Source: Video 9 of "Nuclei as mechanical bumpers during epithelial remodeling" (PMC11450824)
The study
The authors film the epithelium of early Drosophila embryos during germband extension, when cells exchange neighbours and the tissue lengthens along the head-to-tail axis. They ask how the shape and position of nuclei relate to this remodelling.

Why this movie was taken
It shows a double perturbation. The embryo has shRNA knockdown of kugelkern (kuk), which encodes a lamin-like protein implicated in nuclear shape, and was injected with colchicine to disrupt microtubules. The paper's comparison is water-injected kuk embryos, not shown here. RFP:NLS marks nuclei (false-coloured green); Spider:GFP marks cell outlines (magenta). Single panel, live spinning-disk confocal; a single imaging plane is shown, depth not stated. One frame every 15 s; the printed clock runs from 00:00:00 to 00:30:00, read as 30 min. How clock zero relates to the onset of germband extension is not stated. Scale bar 10 µm.

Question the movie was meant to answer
With both treatments combined, how are nuclei arranged in the imaged plane over time, and what do the cell outlines look like?

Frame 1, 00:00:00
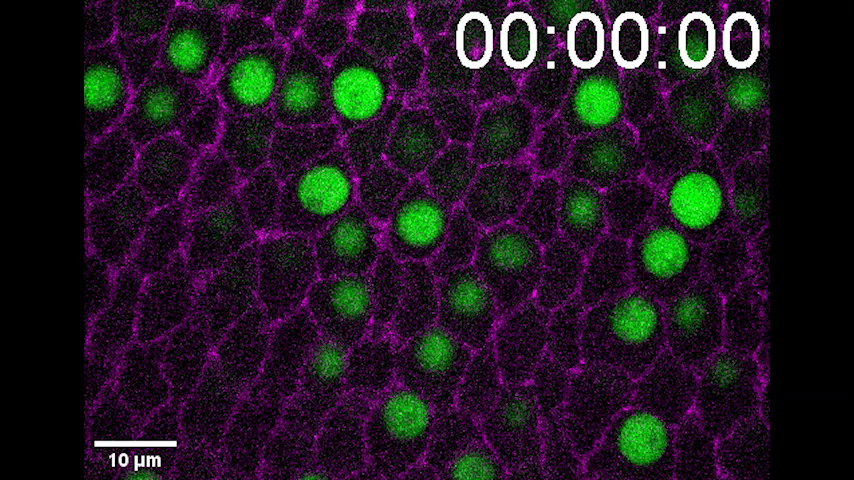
This is the single-layered epithelium of the early Drosophila embryo, made of tall columnar cells that each hold one nucleus. In normal germband extension, known from other work, myosin II enriched at junctions between anterior and posterior neighbours shrinks those contacts, and new ones grow along the head-to-tail axis. Microtubules help position the nuclei, and Kugelkern, a farnesylated inner nuclear membrane protein, helps them elongate and wrinkle during cellularization. This embryo has reduced Kugelkern and disrupted microtubules, so the movie probes where nuclei sit, and how cells pack around them, when both influences are weakened.

The nuclei are already out of register. RFP:NLS fills only a minority of cells strongly; others show small, dim profiles, and many show none. Most likely the plane cuts some nuclei near their middle, grazes others and misses the rest above or below, though uneven reporter levels could add to the brightness differences. The brightest sections are smooth and round, about 6 µm across, and occupy much of their cell's width. Spider:GFP still outlines a continuous sheet, but cell areas vary: cells with large nuclear sections tend to be broad and rounded, while many without are narrower, and one region holds elongated cells. Perhaps nuclei locally widen the cells, but one frame cannot show cause.

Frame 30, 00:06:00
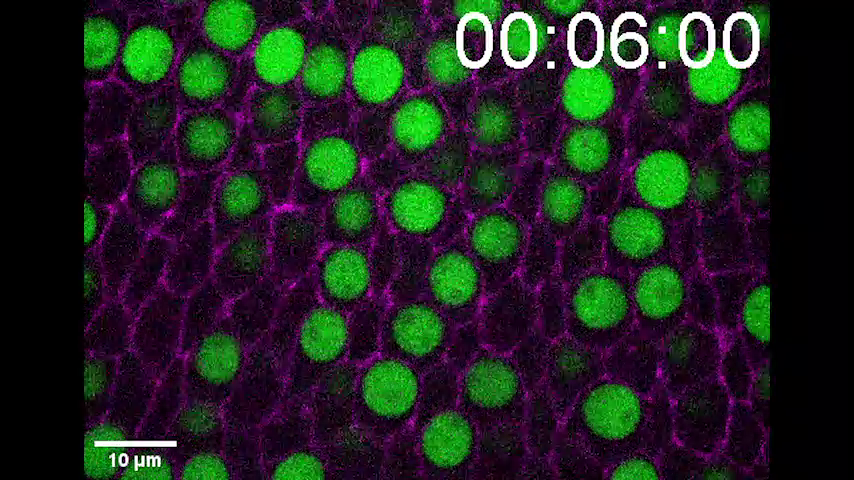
Most nuclei now present larger cross-sections to the imaged plane, but they remain out of register. The typical section widens from under 4 to over 5 µm, fastest in the first two minutes while the whole sheet drifts: grazed profiles become sharp discs, the largest about 7 µm across, while a few stay dim and many cells still show no nucleus. The widespread gain probably reflects nuclei and plane shifting relative to each other; a focus change could contribute, so this is not proof of active nuclear migration.

The sheet also narrows. Nuclei at the two ends of the field move steadily toward each other, bringing their separation down by about a tenth, with no matching extension across that axis, though which body axis this is remains unknown.

Large round nuclei now span most of their cell's width but leave a nucleus-free rim, and Spider:GFP shows slender, nucleus-free profiles squeezed between them. Cells with a bright nuclear section outline roughly twice the area of those without, about 60 against 30 µm². This fits round nuclei crowding their neighbours, but convergence could also slim these cells. Clear neighbour exchange cannot be picked out here.

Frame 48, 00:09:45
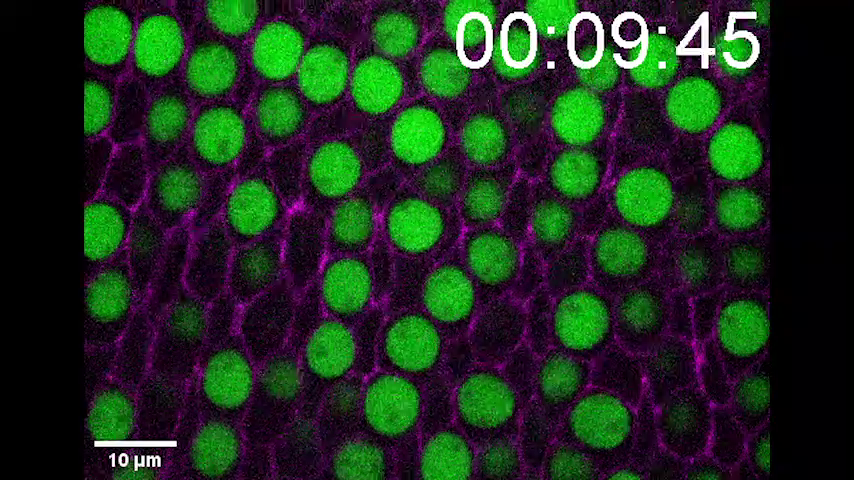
The nuclear layer keeps reshuffling in depth without coming into register. Many dim RFP:NLS profiles grow gradually into broad, sharp discs, while a few nuclei fade, one shrinking beside a neighbour that stays large. Nuclei in neighbouring cells therefore sit at different depths. If they lie both above and below the imaged plane, one shared shift of tissue or focus would enlarge some and shrink others, so independent nuclear migration is not shown.

The sheet narrows by roughly another 3 to 6%, and extension now appears, but unevenly: on one flank, nuclei separate by about 10% across the narrowing axis, while the opposite flank lengthens little or even shortens. Spider:GFP outlines on the extending flank enclose slender, mostly nucleus-free cells drawn out along that direction, and some nuclei there look slightly oval. This suggests that cell stretching contributes, alongside any crowding by nuclei. Clear neighbour exchange still cannot be followed.

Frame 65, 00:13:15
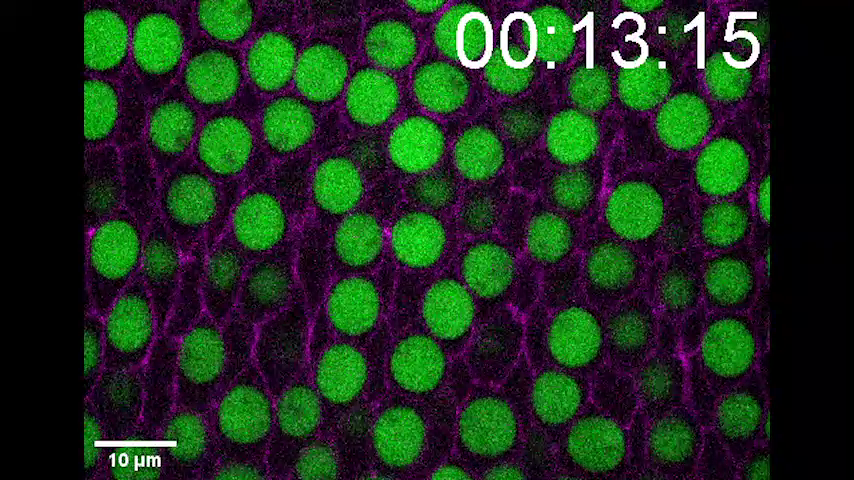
The epithelium keeps converging and extending while its nuclei stay scattered in depth. Nuclei at opposite ends of the field draw another 3 to 6% closer. Across that axis they separate by about 7% on the extending flank, 2 to 3% mid-field and only about 1% on the far flank, so deformation is graded across the sheet.

Nuclei in nearby cells change section in opposite directions. Several RFP:NLS profiles on the extending flank gradually swell from dim to broad, whereas some mid-field and toward the far flank shrink and dim beside others that grow. Tilt of the sheet through the plane could explain the regional bias, and opposite starting depths the mixed changes, so independent migration remains unproven.

Many broad nuclei on the extending flank are now clearly oval along the extension direction, in narrow cells, while nuclei elsewhere are mostly round. Surrounding cells probably deform them, so they are not perfectly rigid spheres. Spider:GFP is fainter but still outlines slender cells into which nuclei are emerging; neighbour exchange is not evident.

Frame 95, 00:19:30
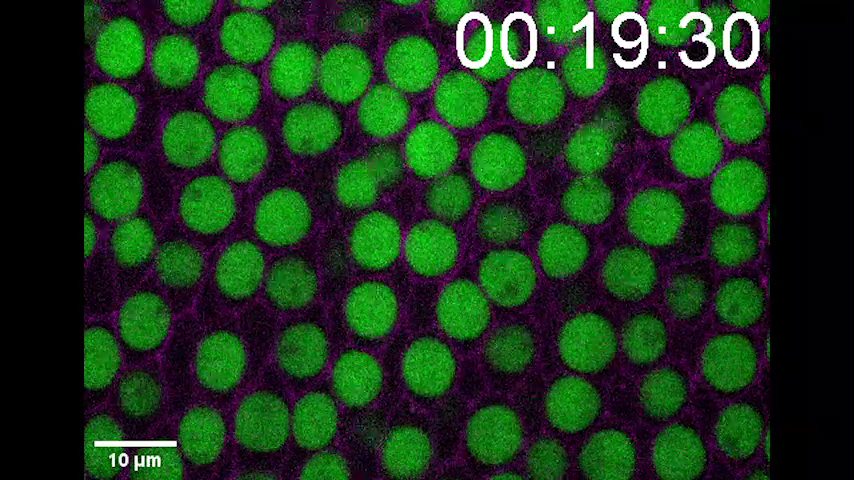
The epithelium's convergence slows and its extension stalls. Nuclei at opposite ends of the field draw only about 1% closer overall, more on the far flank, and across that axis, instead of separating, they come together by about 2% on the formerly extending flank, 1% mid-field and 4% on the far flank. The layer may be relaxing or packing more tightly at this depth, but tissue tilting through the plane could also do this.

More nuclei now share the plane without becoming level. On the formerly extending flank, several dim RFP:NLS profiles gradually become broad discs and many stay oval, while a minority across the field shrink. In two places a blurred nucleus overlaps a sharper neighbour: one pair forms as a nucleus fades, the other as a dim one brightens. Adjacent nuclei therefore probably lie partly above or below one another.

Spider:GFP weakens but its outlines can still be traced: cells bulge around their nuclei, and nucleus-free profiles shrink to small wedges between them. In one place a slender, nucleus-free cell withdraws its tip from between two neighbours as their nuclei broaden, and those neighbours meet. Contacts thus change at this depth, although one plane cannot show exchange along the whole cell.

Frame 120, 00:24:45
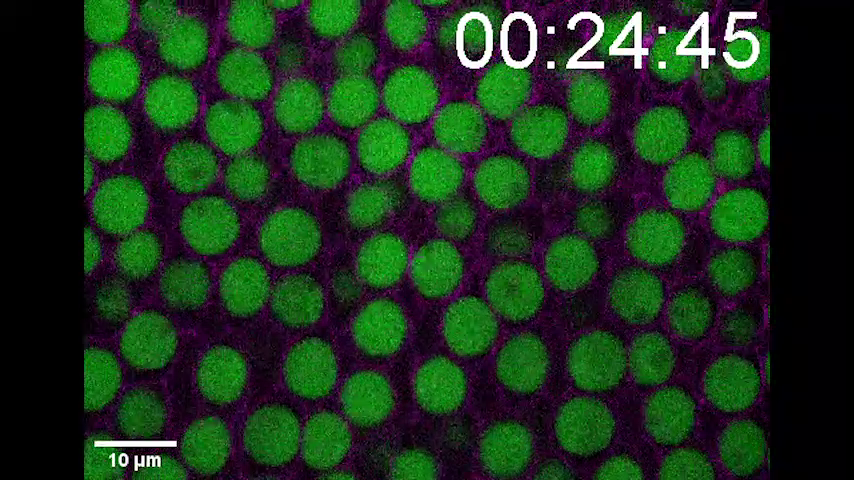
The nuclei keep exchanging depth while the sheet flows without net extension. Trailing nuclei travel about 4 µm and leading ones about 2 µm, so spacing along the flow shrinks by about 4% overall, most in the trailing half. At right angles the field as a whole is unchanged, but the formerly extending flank widens by 2 to 3% while the far flank narrows by about 4%. This could be real compression, or tilting of a curved sheet through the plane.

Gains and losses of nuclear section are now evenly matched, and neighbours again change in opposite ways: one RFP:NLS profile shrinks almost to nothing beside another that enlarges, and several central nuclei fade as others nearer the leading side become broad discs. In one overlapping pair the blurred partner disappears, leaving a round nucleus; the other pair persists but dims. The fading sections shrink gradually and keep a confined signal, which fits leaving the plane better than the envelope breakdown and reporter dispersal expected in mitosis.

The layer thus remains staggered and crowded, with nuclei still smooth and mostly round. Weak Spider:GFP outlines still trace a mosaic of cells swollen around broad nuclei, with small nucleus-free wedges between them.

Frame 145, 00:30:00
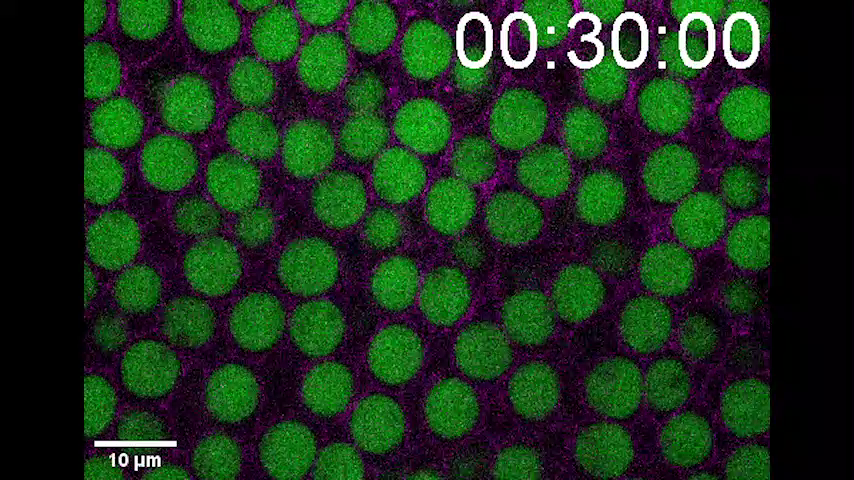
The sheet keeps compacting along its flow, and on one flank it now clearly widens at right angles. On that flank, where trailing nuclei travel about 6 to 7 µm and those ahead only 2 to 3 µm, spacing along the flow falls by about 10% while perpendicular spacing grows by about 8%; elsewhere spacing along the flow falls by about 5% with no clear widening. Uneven convergence with extension would produce this, although tilting of a curved sheet could contribute.

In the compacting region, one nucleus gradually shrinks and dims as larger nuclei on either side draw closer, while a nearby nucleus enlarges and brightens. Losses of nuclear section now outnumber gains across the field. Crowding may push some nuclei out of this plane, but a depth series would be needed to show it.

After 30 minutes the nuclei are larger in section than at the start and mostly smooth and round, yet still staggered in depth, with some nearly touching. Weak Spider:GFP outlines still show cells bulging around their nuclei and small nucleus-free wedges squeezed between them. Without the water-injected kuk embryo the colchicine effect cannot be isolated.

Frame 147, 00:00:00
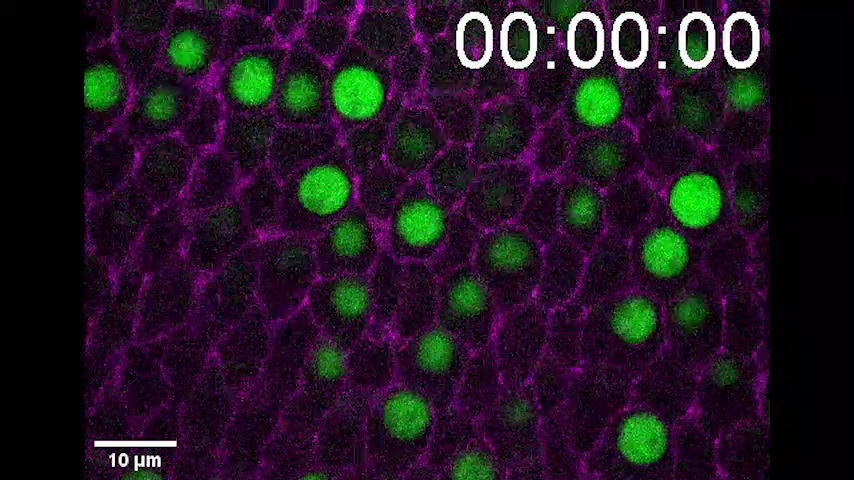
The tissue has not reversed: the clock returns from 00:30:00 to 00:00:00 and the scene matches the opening one, so this is almost certainly the movie restarting. The loss of nuclei and return of sharp outlines are not biological events.

Set beside the end state, this start shows the net change. About 30 nuclei have visible RFP:NLS sections here, many of them dim, against more than twice as many at 30 min. The brightest nuclei are brighter here than at the end, so stronger reporter expression does not readily explain the gain. More likely, nuclei and imaging plane moved relative to each other. The largest sections also widen from about 6 to 7 µm, through either cuts nearer the nuclear middle or real nuclear enlargement.

Nuclei are staggered at both times, so the disorder predates the filmed remodelling. What changes is crowding: Spider:GFP here outlines nucleus-free cells of about 40 µm², whereas by 30 min the nucleus-free profiles are mostly small wedges between cells swollen around their nuclei.

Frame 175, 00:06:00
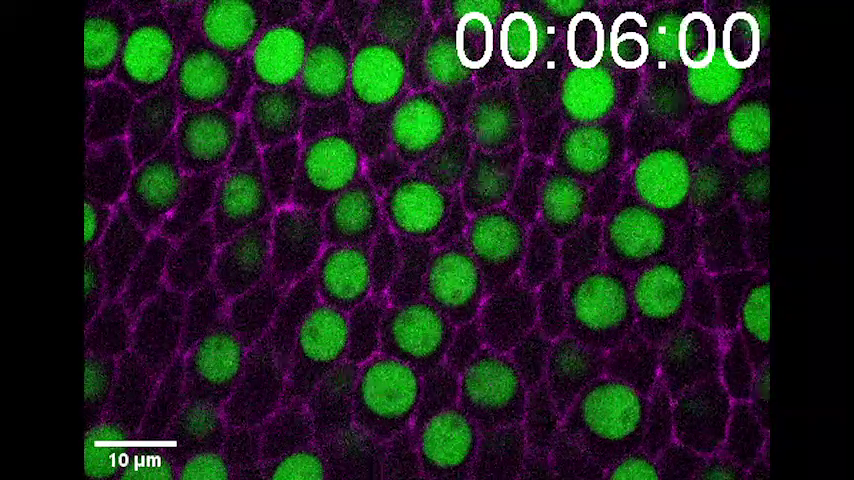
The movie is replaying its first six minutes, so the epithelium shows no new behaviour, but the second look clarifies how nuclei enter the plane. In the first two minutes the whole sheet drifts about 3 µm across its narrowing axis, then this drift nearly stops. Many nuclear sections enlarge during it, probably because the tissue shifts through the plane. Others keep swelling afterwards, with a further clear gain in the last minute or so. A few dim nuclei stay dim or fade, so stagger persists.

The broadest RFP:NLS discs barely widen, whereas grazed neighbours grow by a third or more. That favours cuts nearer the nuclear middle over general swelling.

The sheet narrows by roughly 8 to 12%, while perpendicular spacing stays level or shortens by up to 5%. Its area at this depth therefore shrinks, unlike pure convergent extension; cells may slim here and widen or lengthen elsewhere, or a curved sheet may be tilting.

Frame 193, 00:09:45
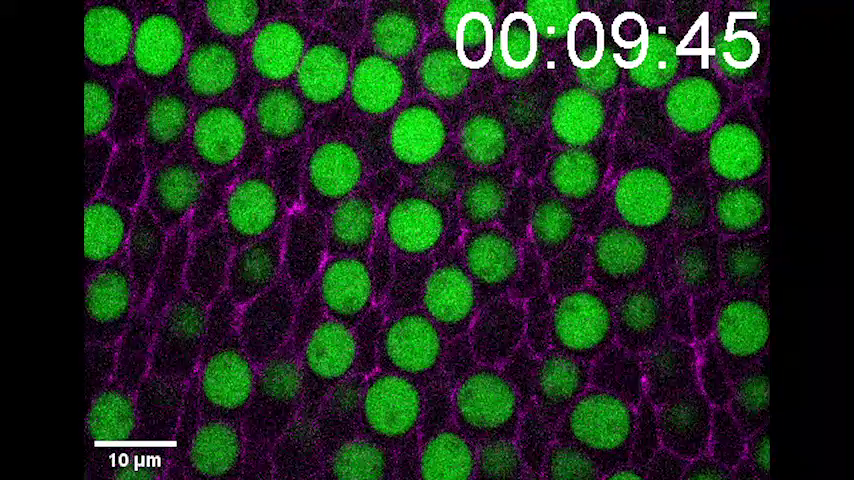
The movie is still replaying, so the epithelium does nothing new, but this second look shows how unevenly the sheet deforms. Remeasured across the field, it narrows by about 5 to 8%, slightly more than I reported. Perpendicular spacing grows by about 10% on the extending flank and 2% mid-field, but falls by 4 to 5% on the opposite flank, so that side loses area at this depth.

Gains in nuclear section dominate the extending flank, where several RFP:NLS profiles broaden and some become oval along the slender cells. On the compacting flank, one nucleus shrinks steadily from about 6 to 4.5 µm beside a neighbour that stays broad, and elsewhere a dim nucleus fades while the adjacent one enlarges. Tilt could explain the regional bias. The opposite changes in neighbours still require different depths or independent movement, perhaps as crowding displaces nuclei along the tall cells. Spider:GFP outlines stay continuous but do not resolve neighbour exchange.

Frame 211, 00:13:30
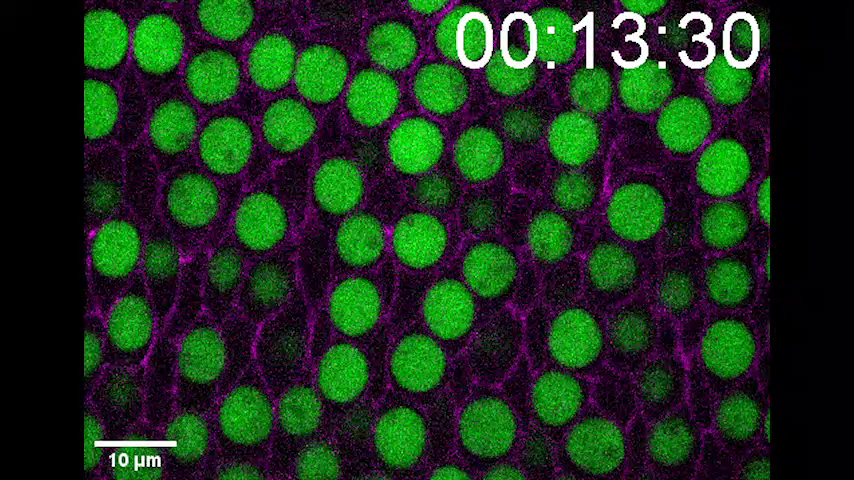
The movie is still replaying, and over the whole field this stretch shows nearly balanced convergence and extension. The epithelium narrows by about 3% in its trailing half and 6% in its leading half, while perpendicular spacing grows by about 7% on the extending flank, 2 to 3% mid-field and 1% on the far flank. Cell stretching, neighbour exchange or both could drive this; Spider:GFP shows drawn-out cells, which favours stretching. In other embryos the invaginating mesoderm stretches ectoderm cells toward the ventral side early in germband extension [PMC11081494], and that pull could explain this flank, but the body axes are not stated here.

On the extending flank, RFP:NLS appears in several previously empty cells, and one dim nucleus broadens steadily into an oval disc, as if the nuclear layer there is tilting into the plane. Mid-field, however, one nucleus sharpens while its immediate neighbour fades, and nearer the far flank another shrinks from about 5.6 to 4.5 µm beside a bright, unchanged nucleus. Nuclear stagger therefore persists through this deformation, although independent migration remains unproven.

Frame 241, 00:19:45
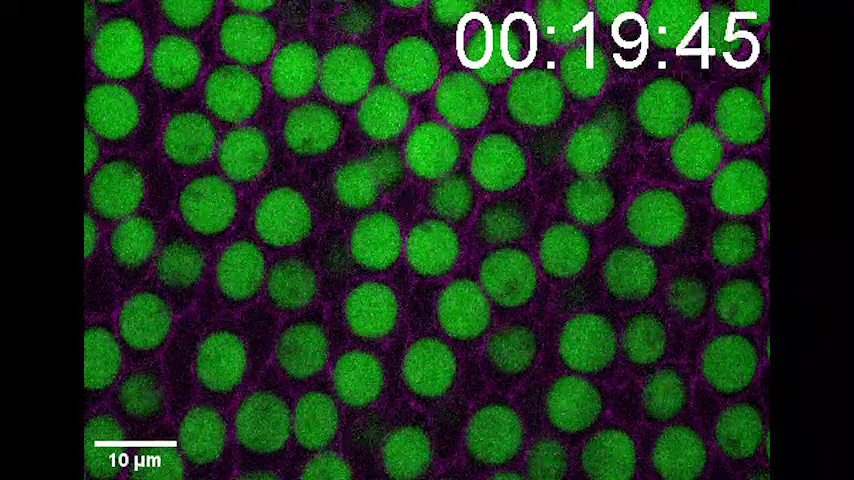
The movie is still replaying, so the epithelium does nothing new, but this second look shows nuclei packing past one another in depth as extension gives way to shortening. Spacing falls by about 2% on the formerly extending flank and mid-field and 4 to 5% on the far flank, most strongly among the trailing nuclei; convergence is about 1%.

Adjacent nuclei change reciprocally. On the trailing edge, a dim RFP:NLS profile grows to about 7 µm while its neighbour shrinks. In one overlapping pair, one nucleus shrinks as its blurred partner brightens; in the other, one partner fades steadily. Apparent centres close from about 5 to 6 µm to 4 to 4.5 µm, less than a nuclear diameter, so these nuclei probably lie partly above one another.

Two far-flank nuclei that had faded before this stretch now return: one recovers from about 4 to 5.4 µm beside a broad neighbour that hardly changes. Nuclei can therefore leave the plane and come back, which is harder to explain by one steady shift of the tissue. Ovals on the formerly extending flank mostly persist, so nuclear deformation continues.

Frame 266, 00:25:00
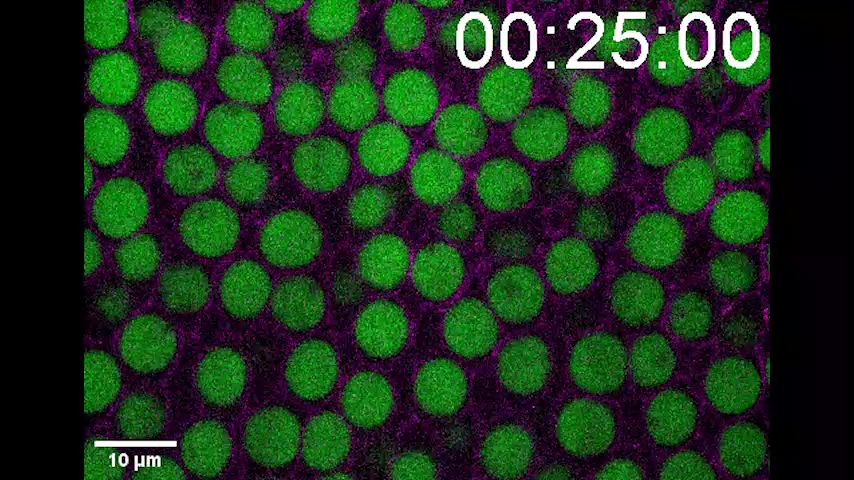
The movie is still replaying, so the epithelium does nothing new, but this second look localises the compaction and relates it to nuclear overlap. Trailing nuclei travel about 3.5 to 5 µm and leading ones 2 to 3 µm. Spacing along the flow therefore falls by roughly 5% or more in the trailing half and about 3% in the leading half. At right angles the formerly extending flank widens by about 2% while the far flank narrows by about 4%.

In the compacting half, a dim nucleus closes on a sharp one, from about 7 to 5.5 µm, until their profiles meet. Nearby, one RFP:NLS section shrinks from about 6 to 5.3 µm while neighbours broaden, one to about 7 µm. Crowding may thus push round nuclei past one another in depth.

Yet one older overlapping pair loses its blurred partner and the other persists while dimming, and toward the far side one nucleus nearly vanishes as its neighbour enlarges. That neighbour change is not matched by strong local compaction, so tissue tilt across already staggered nuclei, or nuclei moving independently, remains plausible.

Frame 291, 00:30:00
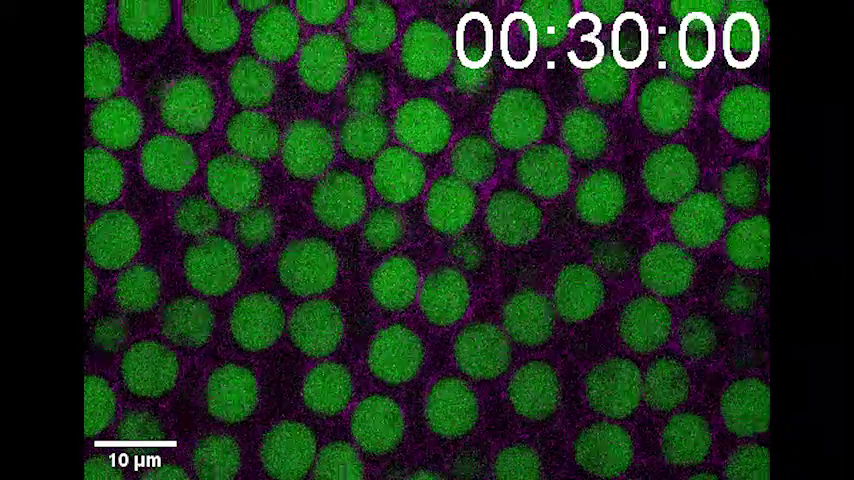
The movie is still replaying, so the epithelium does nothing new, but this second look shows how strongly the compacting flank also widens. In its part nearer the leading side, spacing along the flow falls by about 13% while perpendicular spacing rises by about 10%; nearer the trailing edge the changes are about 6% and 3 to 4%. Locally the tissue thus approaches convergent extension, through cell stretching, neighbour exchange or both. Weak Spider:GFP outlines show rounder cells on this flank than the slender ones seen earlier, but do not settle which.

Within that flank, one RFP:NLS section shrinks, mostly early, toward 5 µm or less and its small neighbour also dims early, while large nuclei on either side close from about 12 to 11 µm. Crowding could be pushing both out of the plane.

Yet several nuclei on the far side shrink or vanish where compaction is weaker and there is no widening, so crowding cannot readily explain every loss; tilt or drift probably contributes. Nuclei remain staggered to the end.

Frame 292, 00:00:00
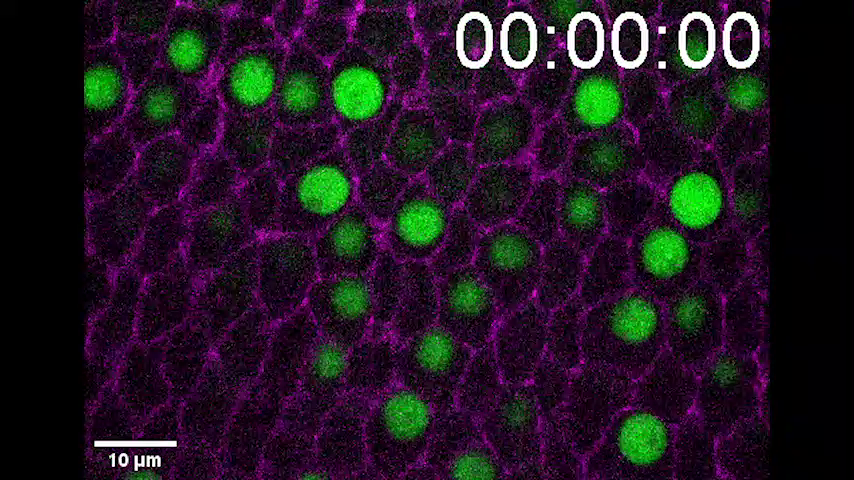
The epithelium has not reversed: the clock resets from 00:30:00 and the opening scene returns, so the movie is restarting again and the apparent loss of nuclei is not a biological event.

This repeat adds two points about the starting state. The flank of elongated cells shows almost no RFP:NLS at first, yet broad nuclei fill the corresponding part of the field by 30 min. Since tissue flows through the field, these need not all be the same cells, but the apparently empty cells most likely had nuclei above or below the plane rather than none.

Spider:GFP also weakens my early link between nuclear section and cell width: several broad, rounded cells hold only dim nuclear profiles or none visible. A large nucleus at this depth is therefore not required for a broad cell, although a nucleus just out of plane could still widen it. Whether colchicine contributes to the initial stagger cannot be judged without the water-injected embryo.

